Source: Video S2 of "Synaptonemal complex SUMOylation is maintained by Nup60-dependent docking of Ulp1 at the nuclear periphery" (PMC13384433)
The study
The authors delete nuclear pore basket proteins, such as Nup60, in diploid SK1 budding yeast (Saccharomyces cerevisiae) and test effects on meiotic recombination, the synaptonemal complex and meiotic progression.

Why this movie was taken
Videos S1 and S2 accompany a live-cell comparison of wild type and nup60Δ. This one is probably nup60Δ, but no label confirms it. A single panel centres on one cell, with part of another at the right edge. Green is Zip1-GFP, a synaptonemal complex protein; magenta is Spc42-mCherry, a spindle pole body protein whose puncta are used to follow the divisions. Cells were kept in sporulation medium (SPM) in a microfluidic plate at 30°C and imaged every 15 min after 1 h in SPM. The file has 73 frames; no clock is printed. Scale bar 2 µm.

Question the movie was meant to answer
How do the level and distribution of Zip1, and the number and position of Spc42 puncta, change over time in this cell?

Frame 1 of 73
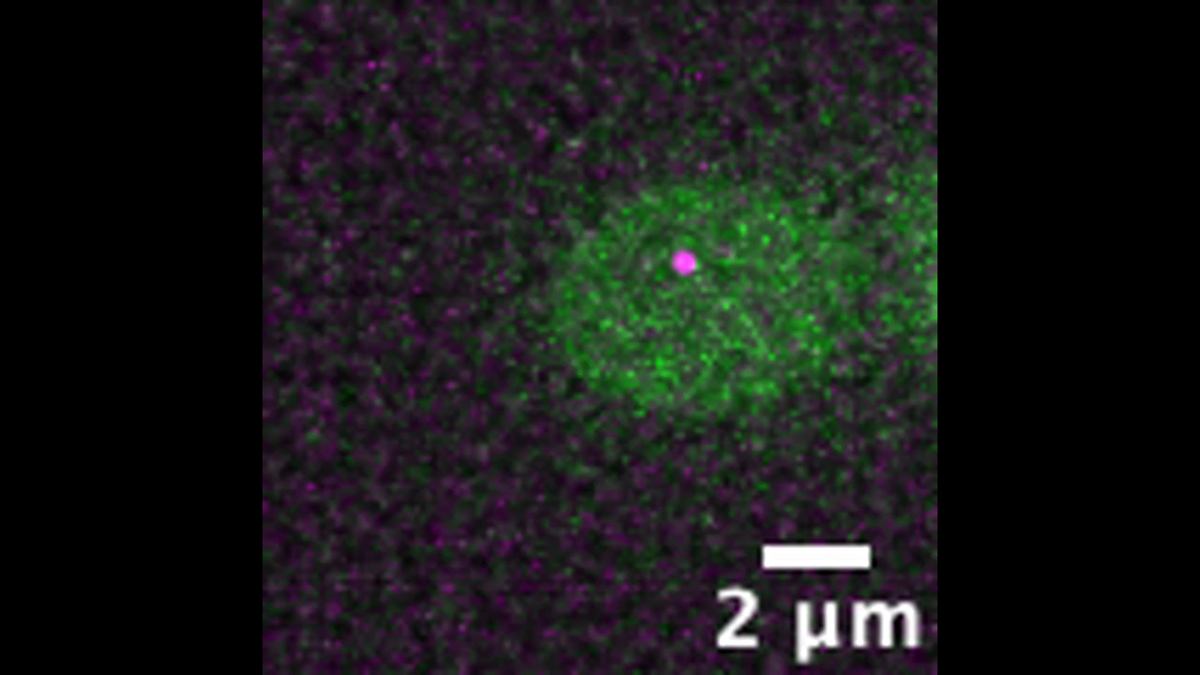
This diploid yeast cell has been starved into meiosis, in which one round of DNA replication precedes two nuclear divisions. In prophase I, Spo11 breaks the DNA and repair pairs the homologous chromosomes. Zip1, the synaptonemal complex's transverse filament, then zips them together along their lengths. Ndt80 activation later drives pachytene exit, dismantling the complex and starting the divisions. Spc42 lies in the core of the spindle pole body, which is embedded in the nuclear envelope and nucleates microtubules. One focus therefore becomes two at meiosis I and up to four at meiosis II. Nup60 anchors the nuclear pore basket, and the experiment asks whether losing basket proteins alters synapsis or the timing of these steps; this cell is probably nup60Δ.

About 1 h into sporulation medium, the cell appears to be before synapsis. Faint, grainy signal fills the whole cell body, roughly 4.8 by 6.4 µm, with no nuclear concentration or threads, so little Zip1 has probably accumulated and much of this glow may be autofluorescence. The single compact Spc42 focus shows that no spindle has separated its poles, though duplicated, still-adjacent bodies would look the same. It also marks one point on the otherwise unlabelled nuclear envelope. Premeiotic G1 or S phase fits, but DNA content is not visible.

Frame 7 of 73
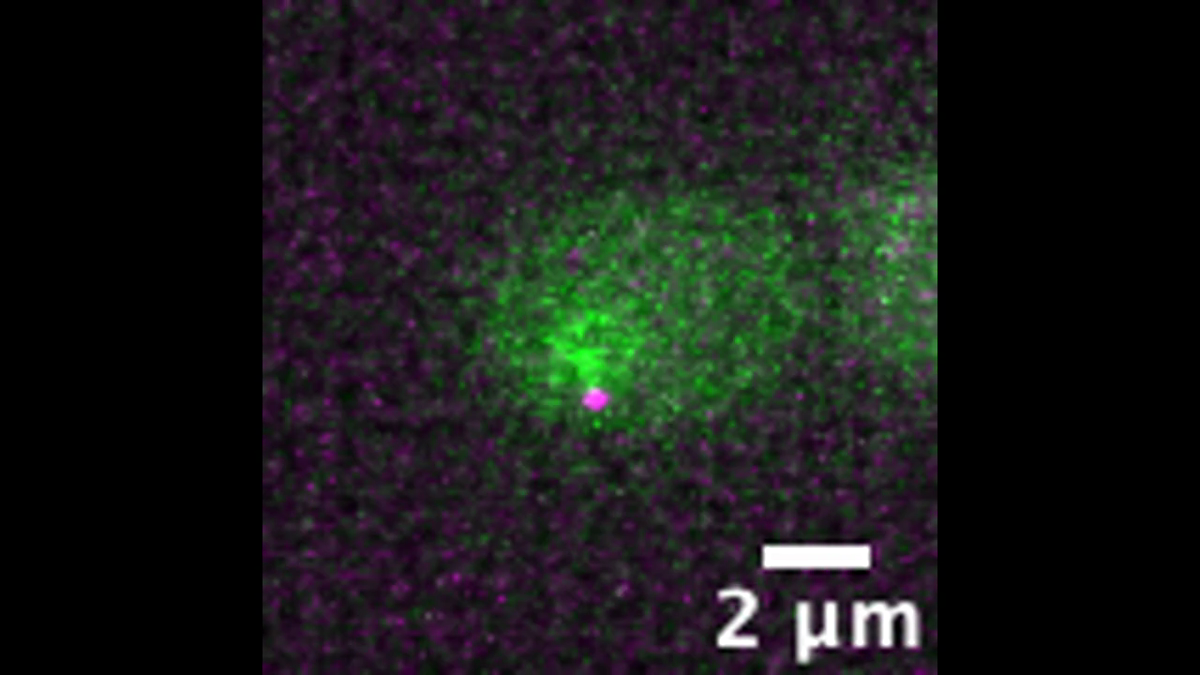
The cell has begun meiotic prophase in earnest: it is now making Zip1 and gathering it in the nucleus. For about the first hour the marker stayed near the diffuse cell-wide glow. By roughly 2.25 h in SPM a patchy concentration stands out, and it is brighter by 2.5 h. The glow persists around it, supporting the idea that much of it is background. The patch, 1.5–2 µm across and next to Spc42, probably marks chromatin inside the nucleus. It is uneven but shows no clear threads, fitting leptotene or early zygotene, when Zip1 is known to load at centromeres and then at synapsis initiation sites. Its position near the spindle pole body could reflect clustered centromeres or telomeres, but neither is labelled.

Spc42 remains one focus, so no spindle has separated its poles. Between about 2 and 2.25 h it shifts more than 2 µm to the opposite side of the cell, probably because the nucleus rotated or moved; cytoskeletal forces are plausible drivers.

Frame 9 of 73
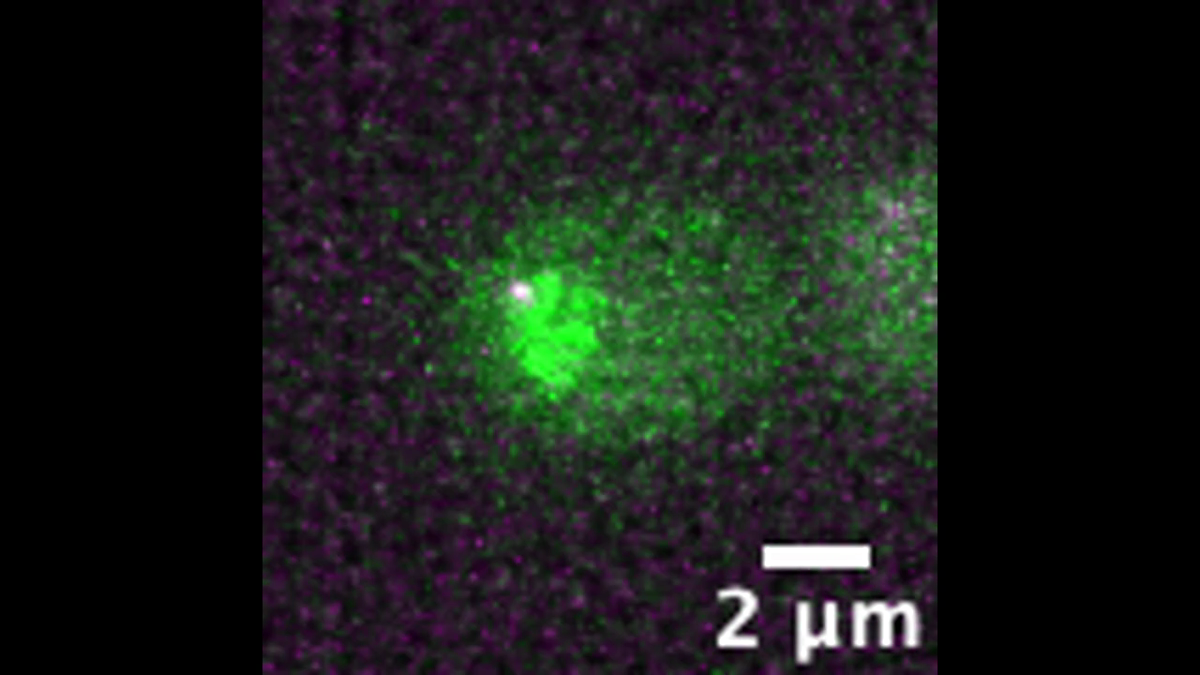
The cell is loading Zip1 onto its chromosomes quickly, probably passing through zygotene as synapsis spreads between homologues. Over half an hour, the nuclear Zip1 patch goes from faint and grainy to a bright, lobed mass about 1.6 by 2.3 µm, with the steepest rise between 2.75 and 3 h in SPM. The nucleus brightens far more than the surrounding cytoplasm, so Zip1 is being concentrated there. The thick lobes and darker gaps fit bundled stretches of synaptonemal complex, but individual threads are not resolved, so full synapsis cannot be claimed. A single compact ball would have suggested a polycomplex, the aggregate Zip1 forms when assembly fails; the mass does not look like that.

Spc42 stays one focus, so the cell remains in prophase. It swings about 2.4 µm around the Zip1 mass, and the mass shifts toward the same end of the cell, suggesting that the nucleus is turning and moving. In budding yeast, actin-driven, telomere-led motion is strong at this stage and could contribute.

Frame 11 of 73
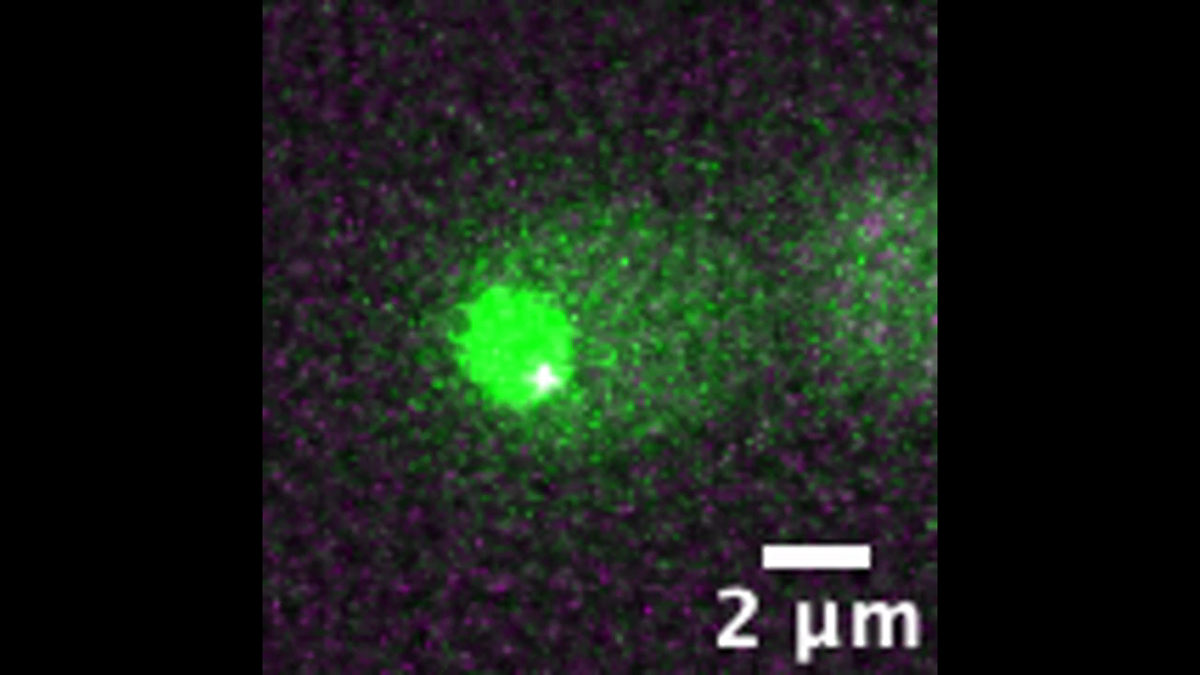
The cell keeps accumulating Zip1 until it fills most of the visible nucleus, as expected when synapsis extends along most chromosome pairs in late zygotene or early pachytene. By 3.25 h in SPM the lobed mass has become a broad domain with only small gaps. By 3.5 h it is nearly continuous, rounded and about 2.2 µm across. The signal is now close to display saturation, which could hide separate threads, and unassembled nuclear Zip1 could add to it, so complete synapsis remains unproven. The cytoplasm stays dim, so Zip1 is still being imported and retained in the nucleus; if this is nup60Δ, basket loss has not blocked that.

Spc42 remains one focus, so no meiosis I spindle has separated its poles. It moves about 0.8 µm, then about 2.4 µm, going from one edge of the Zip1 domain to overlap its opposite side. The domain itself shifts only about 0.9 µm in that second step, so the nucleus probably rotated as well as moved.

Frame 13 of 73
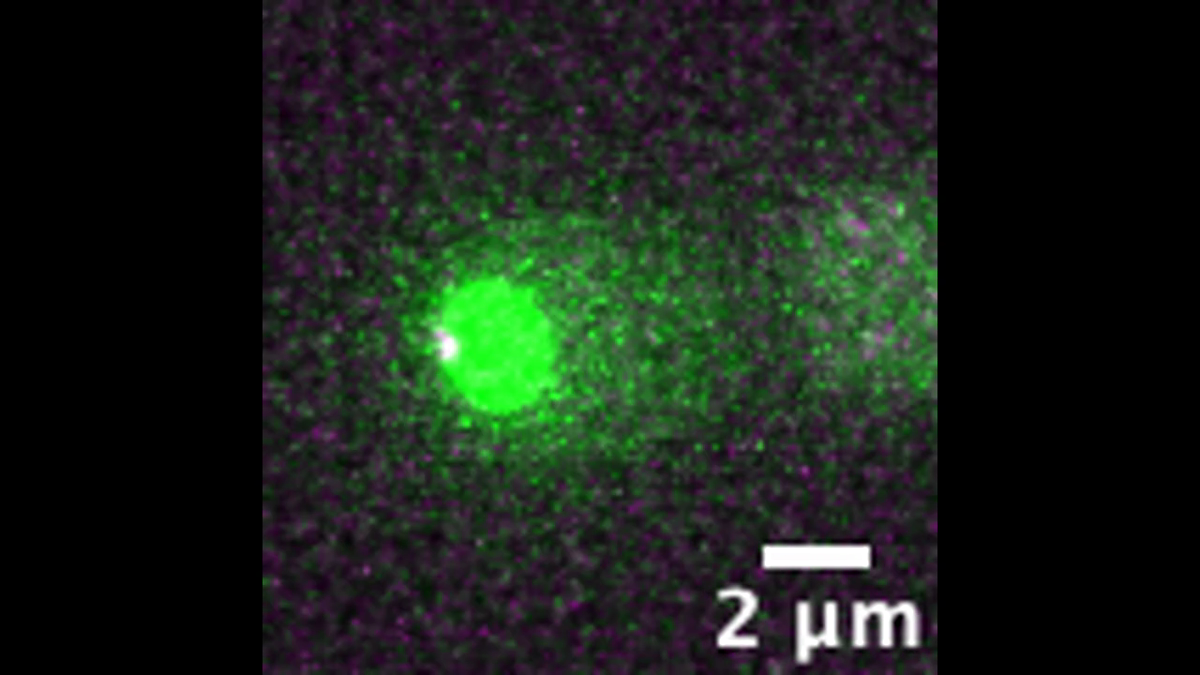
The cell has reached a state that best fits pachytene, with Zip1 now spread almost evenly through the nucleus. By 4 h in SPM the Zip1 domain has lost its remaining gaps and ragged edge and grown slightly, from about 2.2 to 2.4 µm across, so loading has slowed or is hidden by display saturation. Individual complexes are unresolved, so a large unassembled nuclear pool remains possible.

Spc42 is still one focus, so no spindle has separated its poles. It is no longer round, though: it measured about 0.45 µm across before Zip1 loaded and is now about 0.6 × 0.4 µm. A duplicated pair lying side by side would look like this, and so would a body moving during exposure. It goes from one edge of the Zip1 domain, over its middle at 3.75 h, to the opposite edge at 4 h, while the domain's centre moves only about 0.3 µm. Because the spindle pole body sits in the nuclear envelope, its mid-domain position must be the near or far face seen in projection. The nucleus is therefore probably rolling largely in place, strengthening the earlier rotation reading. Telomere-led pulling by actin could drive this, although neither is labelled.

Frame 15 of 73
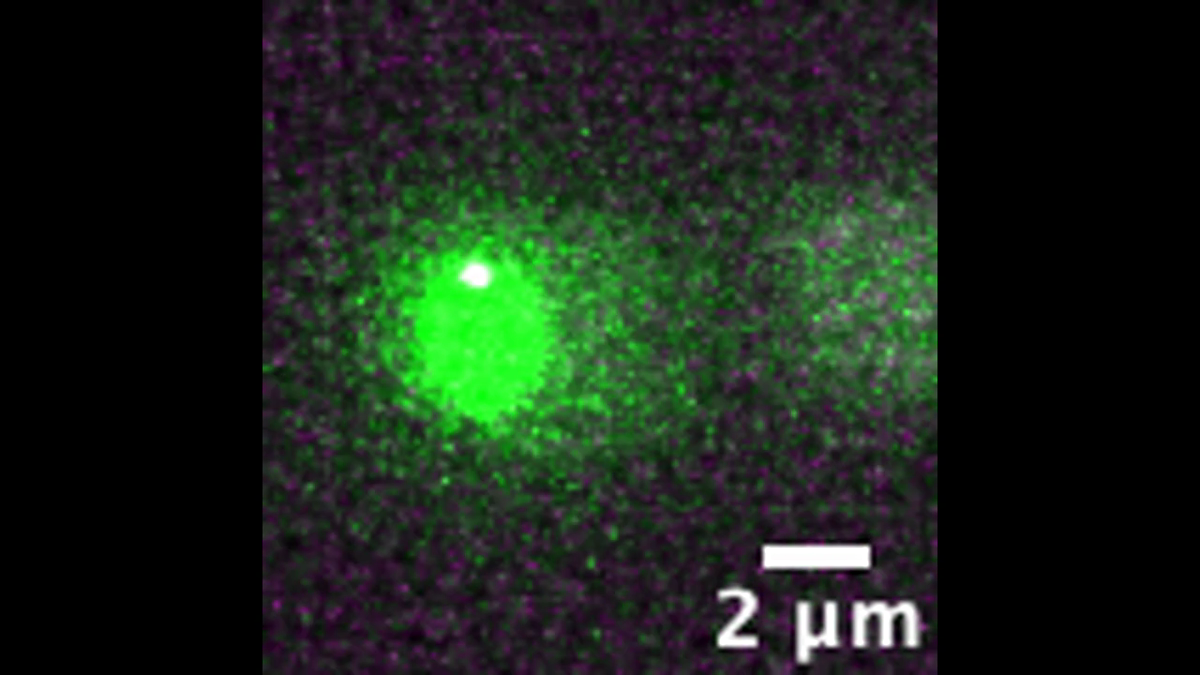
The cell holds a pachytene-like state while its nuclear Zip1 pool probably keeps growing. Between 4 and 4.5 h in SPM the Zip1 domain widens from about 2.2 × 2.6 to 2.6 × 3.2 µm, mostly by 4.25 h, and a brighter haze surrounds it. Continued import would produce this, because a stronger saturated signal blurs past its true edge. A swelling nucleus or a change in focus could contribute, and without an envelope marker they cannot be separated. Zip1 shows no breakup or loss, so the complex is not visibly being dismantled as it would be after Ndt80-driven pachytene exit.

The spindle pole body still forms one Spc42 focus, with no separated meiosis I poles. It travels about 1 µm along the domain's rim, then about 2.2 µm to the opposite side, while the domain's centre barely moves. That supports the nucleus rolling in place, so prophase motion probably persists; at 15-min sampling, its path and speed between frames are unknown.

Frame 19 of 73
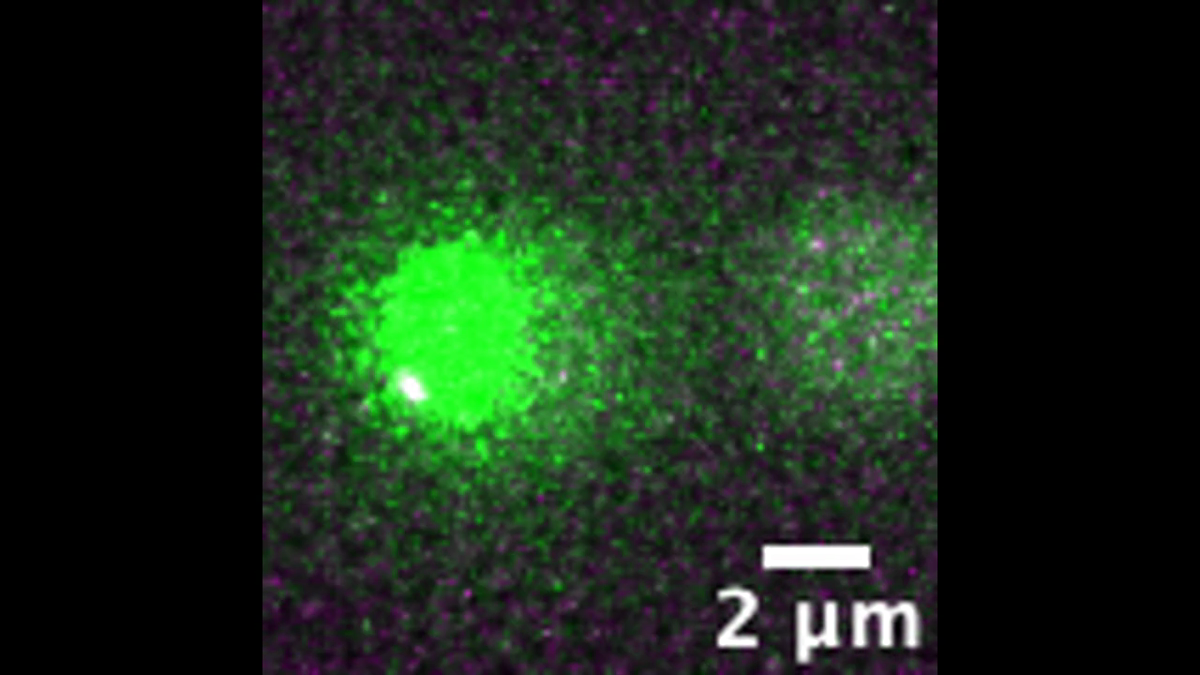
The cell stays in a pachytene-like prophase for another hour, keeping its nuclear Zip1 with no sign of pachytene exit. Between 4.5 and 5.5 h in SPM, the saturated domain widens gradually from about 2.6 × 3.2 to 3.1 × 3.6 µm, and the haze around it grows. More nuclear Zip1 would explain this, and full-length yeast complexes are known to go on adding Zip1 during pachytene arrest (PMC3469433); an unassembled pool, cytoplasmic Zip1 or out-of-focus light could also contribute. The presumed wild-type cell of the companion movie shows much the same growth and still holds its Zip1 at this time, so nothing so far marks this cell as delayed.

Spc42 remains one unit and is still often elongated, about 0.65 × 0.4 µm, with its long axis turning between time points. Duplicated spindle pole bodies lying side by side would look like this, as known for yeast prophase before spindle assembly; movement during exposure could also stretch it. Spc42 shifts about 0.8 µm, then roughly 1.5 µm per 15 min, crossing the domain and reaching its opposite rim, so the nucleus is probably still rolling.

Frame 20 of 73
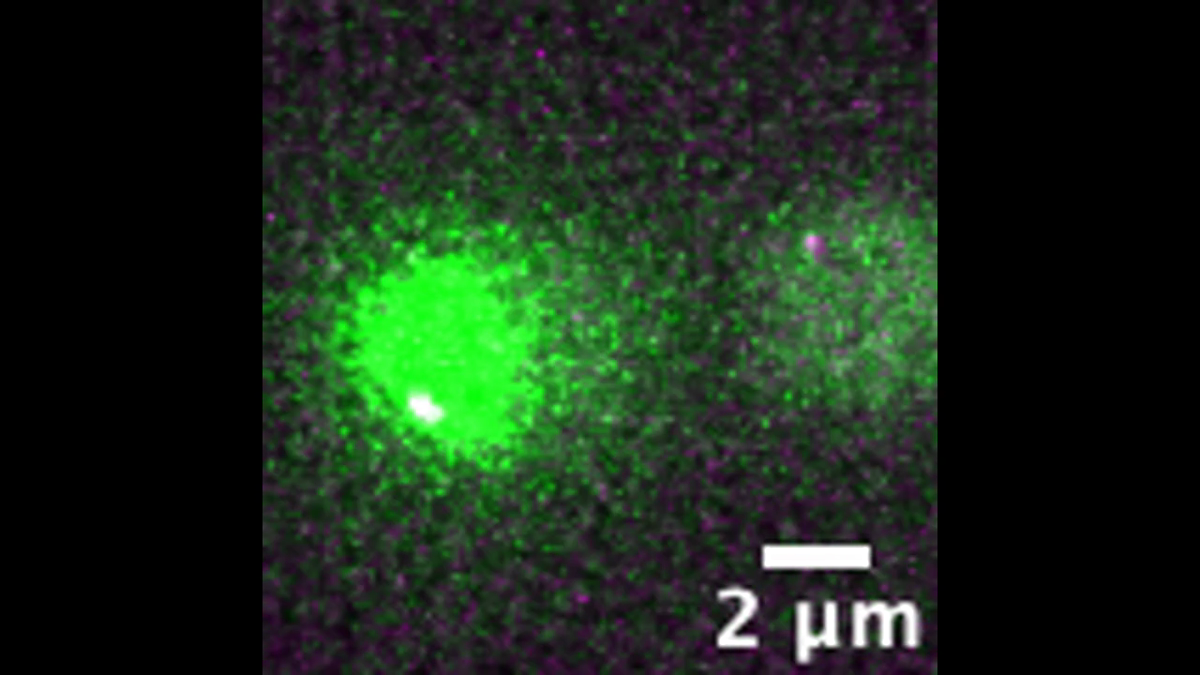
The cell remains in its pachytene-like prophase at 5.75 h in SPM, retaining a saturated nuclear Zip1 domain of about 3.2 × 3.7 µm. The slight widening is within the uncertainty of its ragged edge, so neither continued accumulation nor disassembly can be read from this step.

The spindle pole body still forms one connected Spc42 unit, now about 0.7–0.8 µm long with a hint of two lobes. That modestly strengthens the case for duplicated, side-by-side bodies, but motion blur remains possible and no meiosis I spindle has visibly separated them. Spc42 and the Zip1 domain each shift about 0.5 µm in broadly the same direction, so the nucleus mostly moved as a unit, with little net rolling this time.

The neighbouring cell has a weak Spc42 focus but only diffuse, faint glow, so it lacks comparable nuclear Zip1. It may lag behind or not have entered meiosis.

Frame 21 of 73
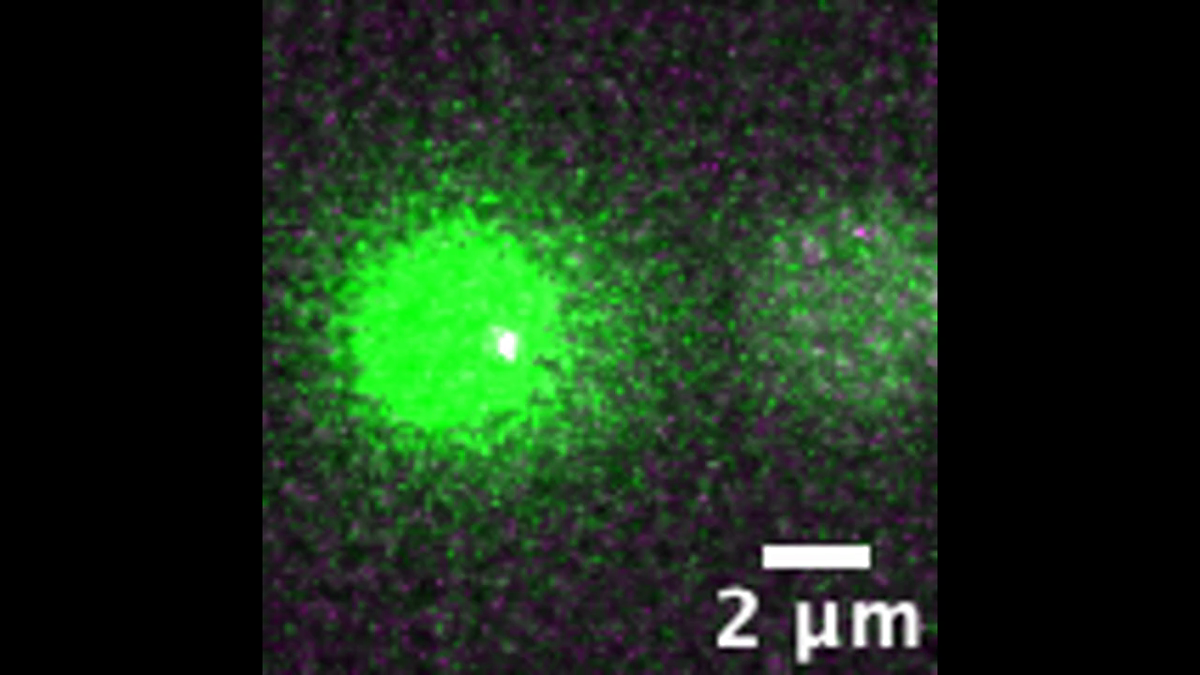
The cell is still in its pachytene-like prophase at 6 h in SPM, and its nucleus has probably rolled again. The Spc42 unit travels about 1.9 µm, from the rim of the Zip1 domain to a point inside its outline, while the domain's centre shifts only about 0.5 µm. The spindle pole body now probably lies on the upper or lower face of the nucleus, seen in projection. The slower step before was therefore not the end of prophase motion.

Spc42 is more compact, about 0.4 × 0.6 µm with a faint shoulder, so the previous hint of two lobes has not developed into pole separation. A side-by-side pair turned partly end-on would look shorter, but so would a single body with less motion blur.

The saturated Zip1 domain is rounder and broader, about 3.8 × 4.1 µm. Continued Zip1 accumulation could explain this, though a focus change or nuclear reorientation could contribute. Zip1 shows no loss that would indicate pachytene exit.

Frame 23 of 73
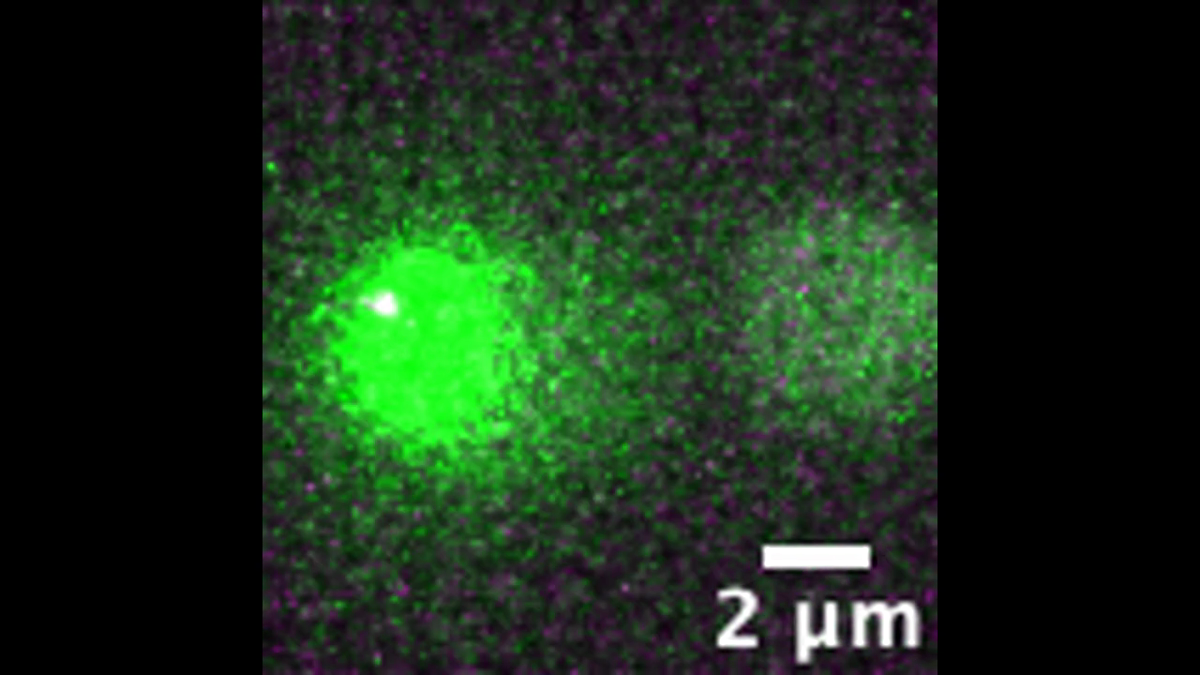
The cell remains in its pachytene-like prophase at 6.5 h in SPM, and its nucleus is probably still rolling largely in place. The Spc42 unit moves about 1.3 µm across the Zip1 domain, then about 2.1 µm to near its opposite rim, while the domain's centre shifts only 0.2–0.4 µm per step. If telomere-led pulling drives this motion, it has not ceased.

The saturated Zip1 domain narrows to roughly 3.2 × 3.7 µm, close to its size at 5.75 h. The 6 h widening was therefore probably a focus or orientation effect rather than a lasting gain, so Zip1 may now be near a plateau. The cell shows no collapse or fragmentation of the nuclear signal, and this small shrinkage is not evidence of pachytene exit.

Spc42 is compact at 6.25 h, then has a dimmer shoulder about 0.5 µm to one side. A side-by-side duplicated pair seen at changing angles fits, though motion blur also could; no meiosis I spindle has visibly separated its poles.

